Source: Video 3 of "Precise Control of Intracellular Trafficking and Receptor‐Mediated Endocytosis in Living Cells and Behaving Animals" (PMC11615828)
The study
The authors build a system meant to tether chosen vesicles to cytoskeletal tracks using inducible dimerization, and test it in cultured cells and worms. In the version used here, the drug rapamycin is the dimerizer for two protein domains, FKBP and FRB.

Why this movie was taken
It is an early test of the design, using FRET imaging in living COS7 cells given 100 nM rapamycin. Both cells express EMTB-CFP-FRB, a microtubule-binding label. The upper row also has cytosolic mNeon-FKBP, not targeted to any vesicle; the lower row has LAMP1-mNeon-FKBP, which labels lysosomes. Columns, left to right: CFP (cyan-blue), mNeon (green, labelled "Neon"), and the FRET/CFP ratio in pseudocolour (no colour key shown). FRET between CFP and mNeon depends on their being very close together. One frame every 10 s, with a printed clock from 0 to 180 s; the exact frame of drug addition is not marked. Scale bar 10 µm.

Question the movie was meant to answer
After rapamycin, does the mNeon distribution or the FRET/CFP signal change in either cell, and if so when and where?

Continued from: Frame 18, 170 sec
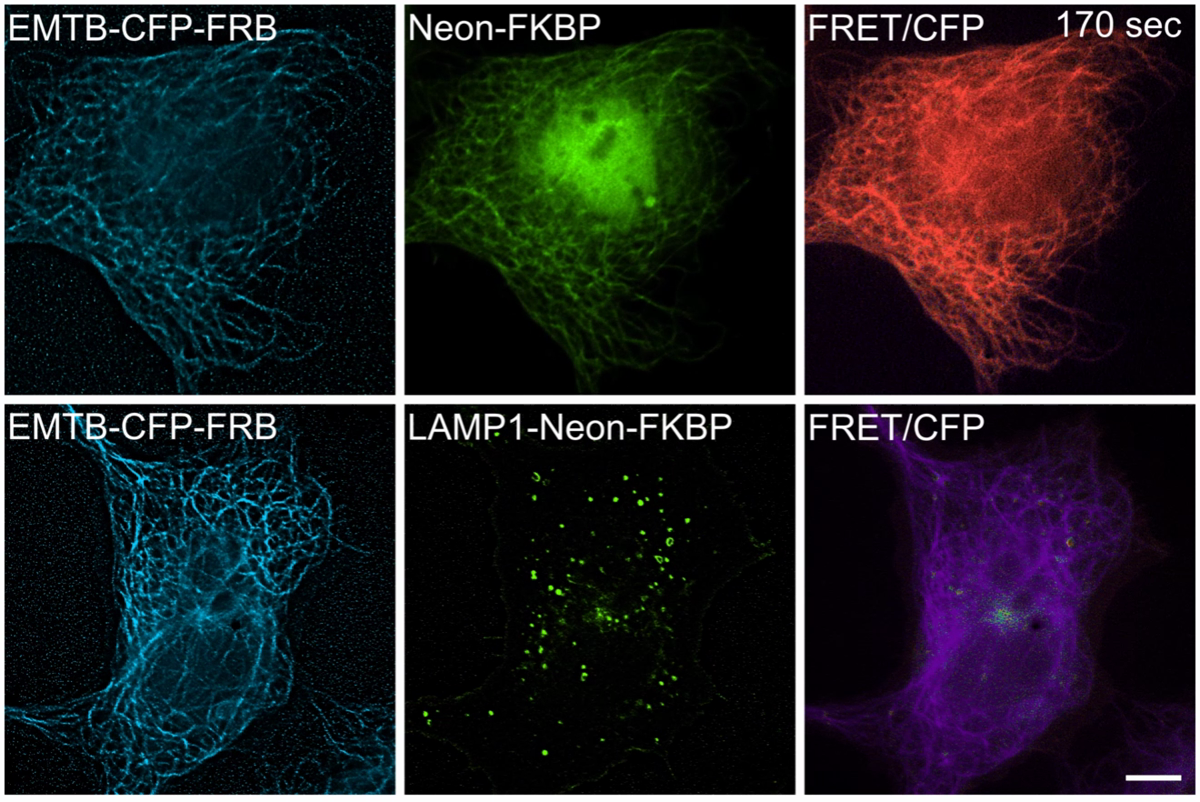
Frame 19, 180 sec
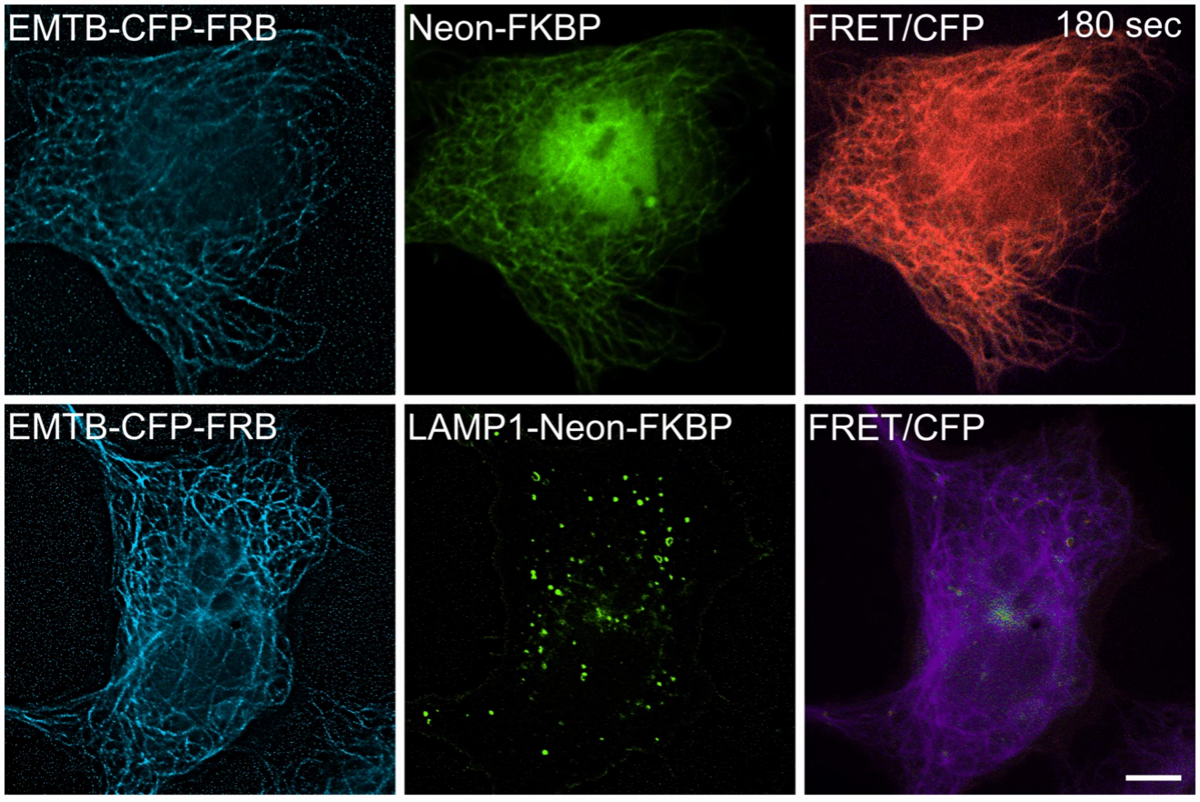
The tethered state persists in both cells to the end of the movie, with no clear new binding over these last 10 s. In the upper cell, microtubules bend and shift slightly, yet mNeon-FKBP and high FRET/CFP still follow them, as expected if FKBP rides on filament-bound EMTB. The nucleus still holds a bright mNeon pool, so capture of FKBP from this compartment remains incomplete.

In the lower cell, FRET/CFP stays raised at the central LAMP1 cluster and at about two thirds of the other lysosomes, including both ring-shaped ones, and fewer than one in ten shifts by more than half a micrometre. The central patch is more diffuse than the resolved lysosomes, so small or out-of-focus LAMP1 membranes probably contribute.

Soluble FKBP thus joined the whole array by about 70 s, whereas LAMP1-bound FKBP joined locally from about 80 s as lysosome traffic stopped. Close contact and loss of movement coincide, which is what a working tether should produce, although one cell per condition cannot by itself exclude another effect of the drug.

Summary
EMTB places CFP-FRB along microtubules, and rapamycin bridges FRB to FKBP. From 0 to about 50 s both cells look unbound: soluble mNeon-FKBP fills cytosol and nucleus, FRET/CFP is low along microtubules, and LAMP1 lysosomes are in traffic, about a quarter shifting by more than half a micrometre every 10 s.

In the upper cell, mNeon faintly traces peripheral microtubules at 60 s. By 70 to 80 s it outlines the whole array as the cytosolic halo drains, FRET/CFP is high along it and CFP has dimmed faster than in the lower cell, as donor quenching would predict. FRET then stays near its plateau to 180 s while the nuclear mNeon pool slowly dims.

In the lower cell, lysosomes slow from 60 to 80 s and then nearly stop: about nine in ten positions are kept over 30 s, compared with half before. FRET spots appear at about a third of the lysosomes outside the central cluster at 80 s and two thirds from about 100 s, and a patch develops from 90 to 110 s at the central LAMP1 cluster, where microtubules converge. Both persist to 180 s, and most microtubule length stays comparatively low. Membrane-bound FKBP probably reaches only neighbouring FRB, whereas soluble FKBP reaches the whole array.

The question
Both cells respond, but differently. In the upper cell, mNeon moves from diffuse to filamentous (faint at 60 s, clear by 70 s), and FRET/CFP rises along the array from 70 s. In the lower cell, the overall LAMP1 pattern barely changes but its movement stops (60 to 90 s), while FRET/CFP rises locally at lysosomes (from 80 s) and the central cluster (90 to 110 s).

The movie answers where clearly, and when only partly. The on-screen label gives rapamycin at 70 s, yet binding is visible at 60 s, so the true delay is uncertain. CFP in the lower cell and in a LAMP1-negative neighbour falls by a similar share, and both gain a faint diffuse ratio rise, so only the local excess at lysosomes counts as FRET evidence. With one cell per condition, no vehicle control here and no colour key, FRET size and reproducibility remain unknown. In the paper's DMSO control (Supplemental Video 5), LAMP1 lysosomes keep moving, whereas in its rapamycin movie (Supplemental Video 4) they stop, which supports tethering as the cause.

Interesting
1. Lysosomes begin to slow by 70 s, when almost none shows raised FRET/CFP. A few bridges may be enough to halt a lysosome before FRET is detectable. Tentative, because 10 s sampling is coarse. Test: faster FRET imaging with tracking of each lysosome, at lower rapamycin doses.

2. The nucleus keeps much of its mNeon-FKBP after the cytosolic halo has drained. Slow passage through nuclear pores could limit the last phase of capture. Moderately sure: the nucleus loses about 15% from 100 to 180 s, a rate bleaching could match, yet the filaments do not dim. Test: image without rapamycin, and add a nuclear export signal to mNeon-FKBP.

3. Lysosomes differ: about two thirds show raised FRET/CFP, most strongly a ring at the side of the cell, and others do not, though most are arrested. Distance to a microtubule may decide. Fairly sure of the variation, unsure of the cause. Test: super-resolution imaging with acceptor photobleaching of individual lysosomes, and nocodazole.

4. LAMP1 faintly outlines the cell edge, so some may reach the plasma membrane, perhaps through overexpression. It could compete for rapamycin or reach cortical microtubules. Tentative, because edge signal is weak and sparse CFP makes ratios there unreliable. Test: surface LAMP1 staining at different expression levels.

